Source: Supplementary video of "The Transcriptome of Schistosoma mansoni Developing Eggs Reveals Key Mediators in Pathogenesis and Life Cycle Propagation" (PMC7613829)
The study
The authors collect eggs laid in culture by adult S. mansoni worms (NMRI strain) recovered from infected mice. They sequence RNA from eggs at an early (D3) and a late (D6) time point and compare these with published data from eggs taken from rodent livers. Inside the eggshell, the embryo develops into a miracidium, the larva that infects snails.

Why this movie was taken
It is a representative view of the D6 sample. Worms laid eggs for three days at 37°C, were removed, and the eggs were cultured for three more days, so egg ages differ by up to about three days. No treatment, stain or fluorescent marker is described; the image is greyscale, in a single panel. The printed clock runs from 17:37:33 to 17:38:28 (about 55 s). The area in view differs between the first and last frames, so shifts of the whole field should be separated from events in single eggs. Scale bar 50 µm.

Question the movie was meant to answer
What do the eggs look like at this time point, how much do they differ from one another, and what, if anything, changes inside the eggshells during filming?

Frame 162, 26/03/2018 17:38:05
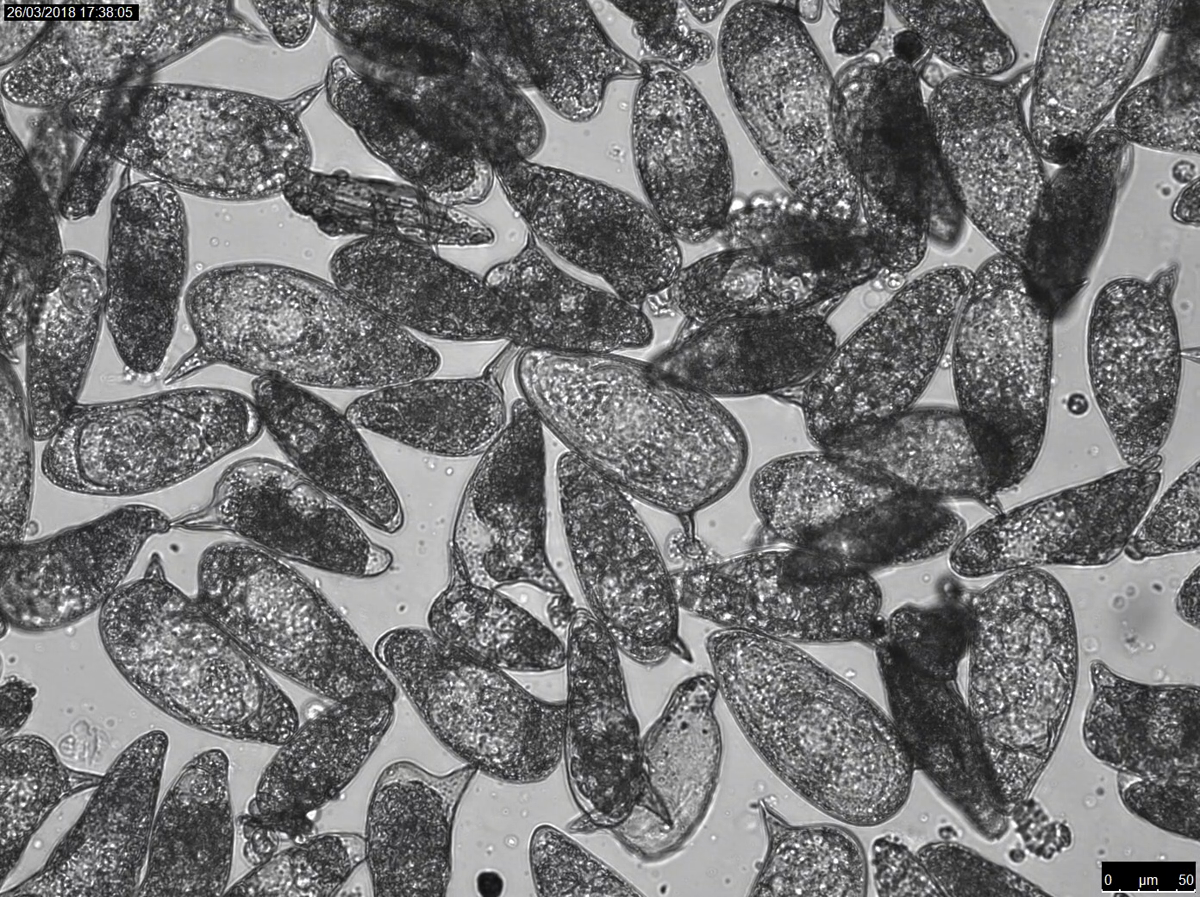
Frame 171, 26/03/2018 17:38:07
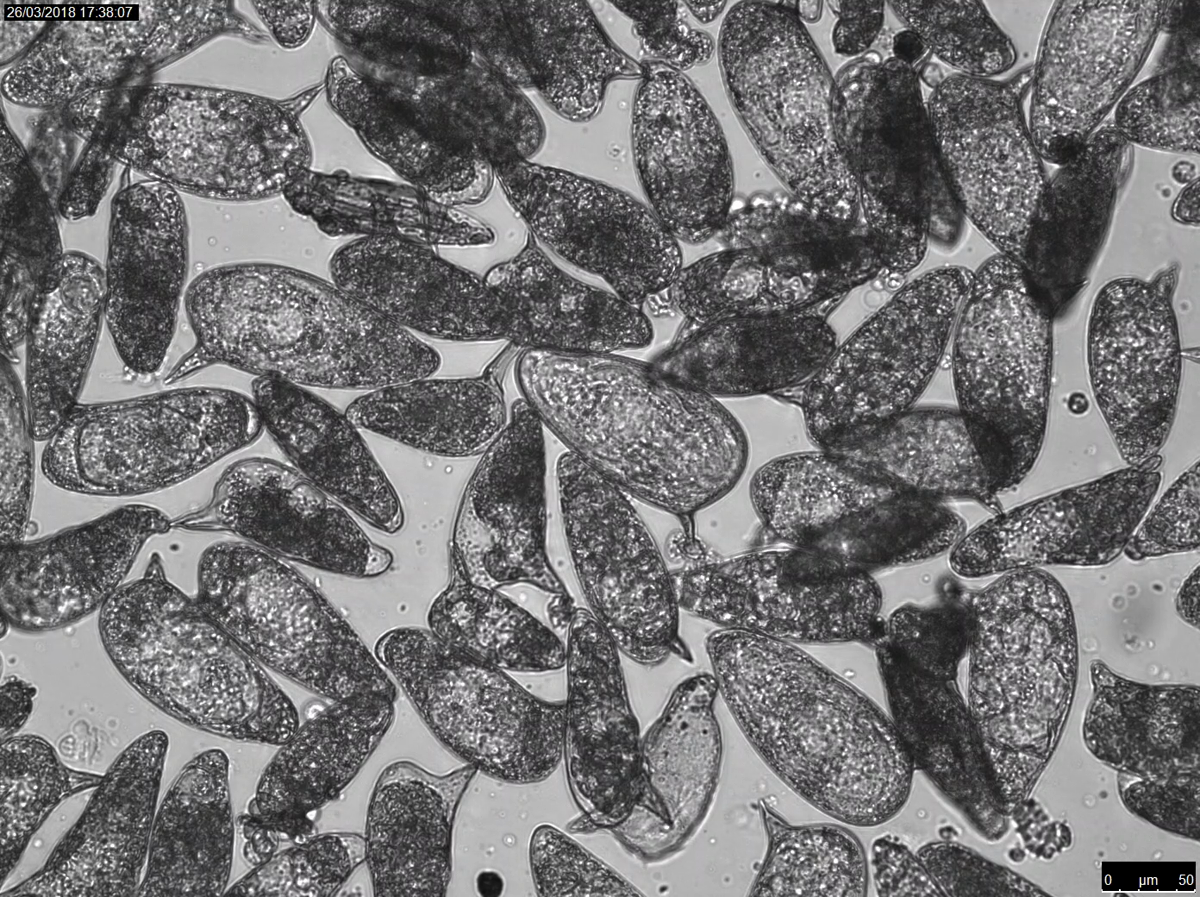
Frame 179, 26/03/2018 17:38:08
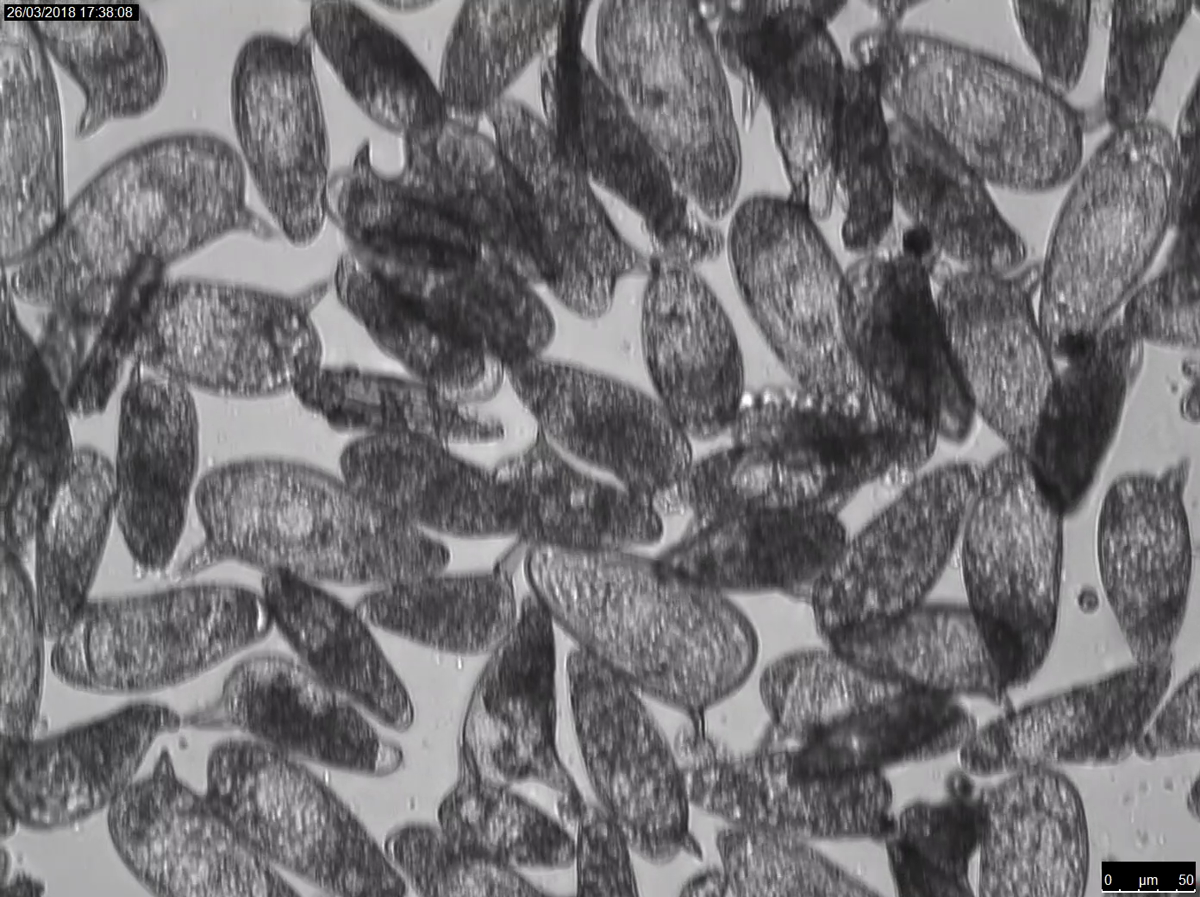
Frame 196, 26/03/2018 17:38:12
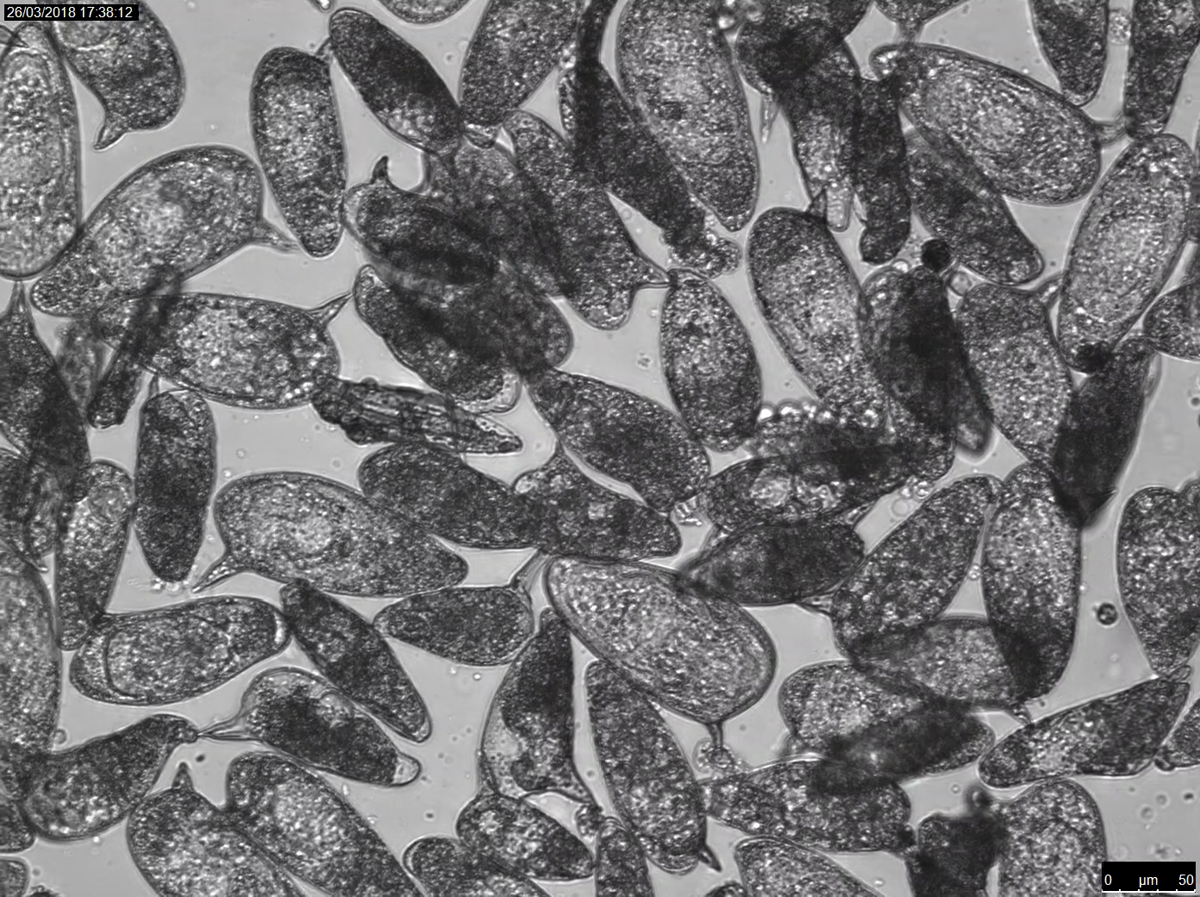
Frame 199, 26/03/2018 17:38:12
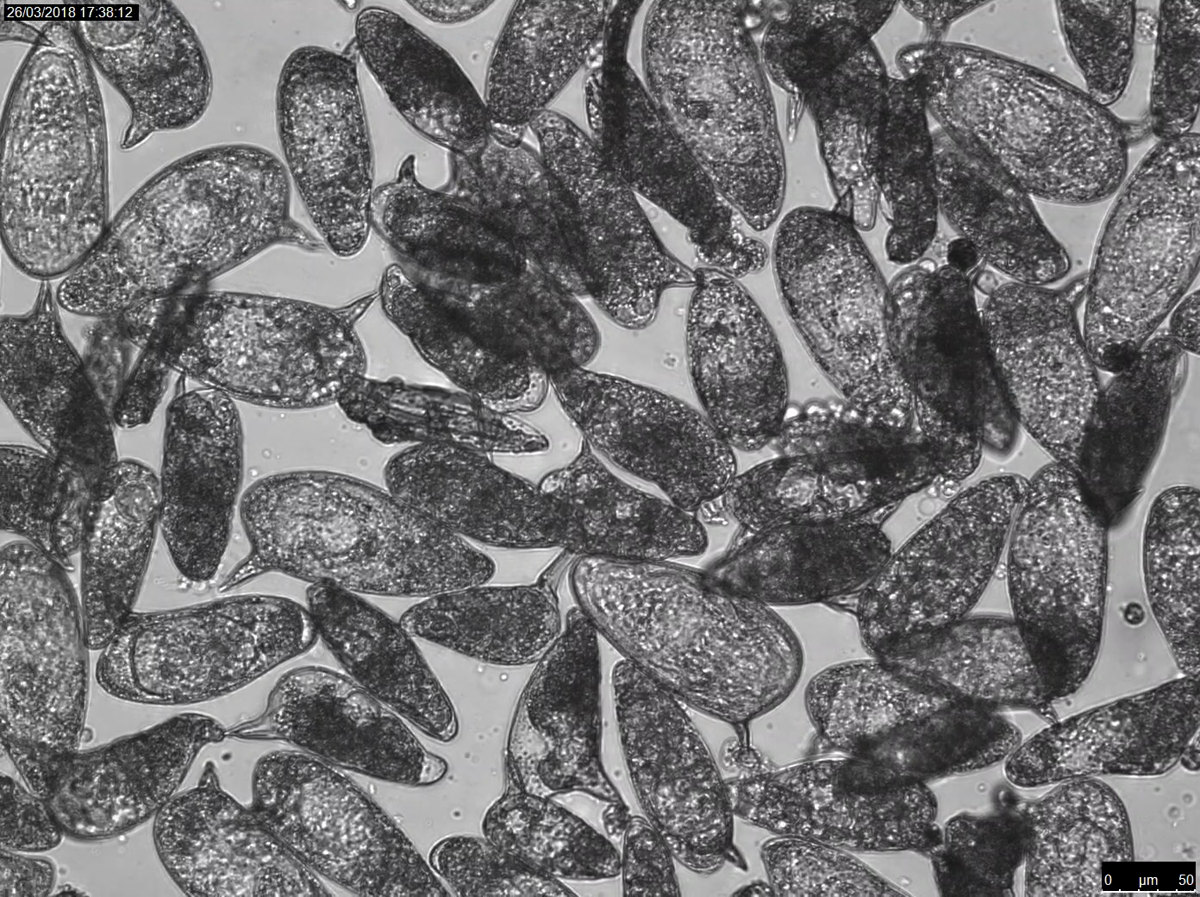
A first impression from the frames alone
A smaller egg with an embryo inside an inset boundary twitches and springs back, possibly showing early motility. Seen (notes): its contents shift near 17:38:04, 17:38:11, 17:38:13, 17:38:18 and 17:38:25. The last shift returns close to the starting position. The egg is narrower than the broad, larva-filled eggs, and its contents stop short of the shell at one pole. The appearance resembles shrunken, failed contents, yet it moves. Inference: muscle may work before the embryo fills the shell, with small elastic twitches before sustained turning. Alternatively this is a mature larva in a small shell.

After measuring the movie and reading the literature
Partly grown parasite embryo repeatedly twitches inside its egg
Inside one small schistosome egg, a body that seems to span only about 60% of the shell's length gives four quick, micrometre-sized twitches six to eight seconds apart, each followed by a slow recoil, much as larger larvae in neighbouring eggs do.

The flagged egg does twitch, but so do filled eggs, and no stain or depth view shows how mature its occupant is. That limits the story from the start.

After registering the stationary stretches, change over time is concentrated in this egg and a few others; neighbours, shell and background stay nearly still. Four times (half-rise at frames 157, 193, 224, 264) the contents jump in about half a second, hold for about a second and relax with time constants of 1.5-2.2 s in the three fitted cases. Gaps are about 7.1, 6.3 and 7.8 s. Typical displacement is 0.4-0.5 um, against 0.06-0.07 um in quiet intervals. Twitches 2-4 share nearly the same motion field (r 0.84-0.92); twitch 1 is less alike (0.44-0.57). The relaxation measured reverses the twitch (r -0.92), though the resting pattern drifts over the whole record. 'Springs back' is right, and failed, shrunken contents are ruled out. Muscle is the best cause, but it is inferred.

Instrument causes fail. Three of four twitches occur with the stage still; one begins near a key-frame refresh, the others do not.

The first reader proposed small elastic twitches before the embryo fills the shell and before sustained turning. A further test went partly against this. Among 9 distinct moving eggs, step-and-recoil was measured in 4, of which 2 are filled, mature-looking eggs. The twitch is therefore not a mark of an early stage. In its favour, a second egg that looks incompletely filled twitches twice in the same way (field r 0.98), while a static egg with a visible central embryo does not move.

What remains is the filling of the target. The inset body spans about 67 um of a 116 um shell, with granular material at both poles; two filled movers have shells of 135-137 um. By the paper's criteria that resembles stage III to early IV. But the granular right end shifts with each twitch, and a single plane cannot show whether the animal lies beneath it. A mature larva in a small egg is about as likely.

The paper reports motile, fully mature miracidia; in the passages and figures opened it gives no motion in partly filled eggs. In-egg twitching is known in water-activated S. japonicum, and moving mature larvae in S. mansoni. The classical staging paper could not be read. This is a real, measured behaviour of a known kind, with an open question about when it starts. Following timed single eggs, with muscle staining at first twitch, would settle it.

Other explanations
1. Mature miracidium in a small shell or with leftover yolk (~0.45, not excluded). For: filled larvae twitch likewise; the granular right end shifts 0.24-0.41 um in each twitch, so the animal may extend beneath it; a well-defined envelope is a mature-egg sign in PMC8939816. Against: clear inset edges at both ends, polar granular material, small shell.
2. Stage move, vibration or focus (~0.02). Twitches 1, 3, 4 fall in stationary holds; twitch 2 overlaps the start of small stage moves but matches 3 and 4 (r 0.84-0.88). Shell and static eggs do not jump.
3. Video key-frame refresh (~0.02). Whole-field steps near 162-163, 222-223, 252-253. Twitch 3 begins close to one (half-rise 224.2) and the 222 step of egg B 190,220 coincides with it, so that step is not counted. Twitches 1, 2 and 4 are clear of them.
4. Passive push by a neighbour (~0.02). Shell still; no registered mover shares all twitch times.
5. Cilia or flame cells (~0.03). Would not give isolated steps with seconds of quiet.
6. Dead or collapsing contents (~0.01). Reversible repeats exclude it.

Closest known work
Nearest: PMC2575399 (passages read), S. japonicum: 'arrhythmic twitching of the miracidium' within the egg after exposure to water. Same: twitching in the shell. Differs: species, mature larvae, activated by water. It even notes one larva in a smaller egg that hatched.
PMC8939816 (passages read), S. mansoni: immature eggs are about two thirds the size of mature ones, without a clear envelope; mature eggs have a well-defined envelope and a moving miracidium. The target is small yet has an inset boundary.
PMC7815046 (passages read): mature S. mansoni miracidium seen moving in the shell; movement used as a sign of life.
PMC11166329 (passages read): summarises Jurberg 2009; stage 6 (immature) has muscle precursors, neural mass and envelopes. No in-egg movement onset in passages read.
PMC6505934, PMC10918852, PMC9257043: passages read, nothing on movement onset.
Not read: Jurberg 2009, Michaels & Prata 1968, Ashton 2001 (not found in searches); Jurberg may state when contractions begin.
Left as new: timing, amplitude and recoil of S. mansoni in-egg twitches in medium, and twitching in one (perhaps two) eggs that look incompletely filled.

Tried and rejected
Drift, stage moves and key frames as cause. Whole-body shift, rotation or shortening: linear fits give <=0.2 um shift, <=2% strain and no rotation, so motion is local. Synchrony with neighbours: none in registered movers. Twitching as peculiar to unfilled eggs: rejected, 2 filled eggs do it. Strict rhythm: not claimable from three intervals. Frames 172-179 masked for poor shell match; the blip near 173 is an artefact. The 'null' window 262-266 for egg B 190,220 was still recoiling (field r -0.81 to the twitch), so it is not a clean null. A check failed on a library argument and was redone in a check. Not all eggs were scored for filling, so the fraction of unfilled eggs that move is unknown; one static egg with a visible central embryo (B 370,550) stayed at <=0.10 um. Searches for onset of movement found no direct match.

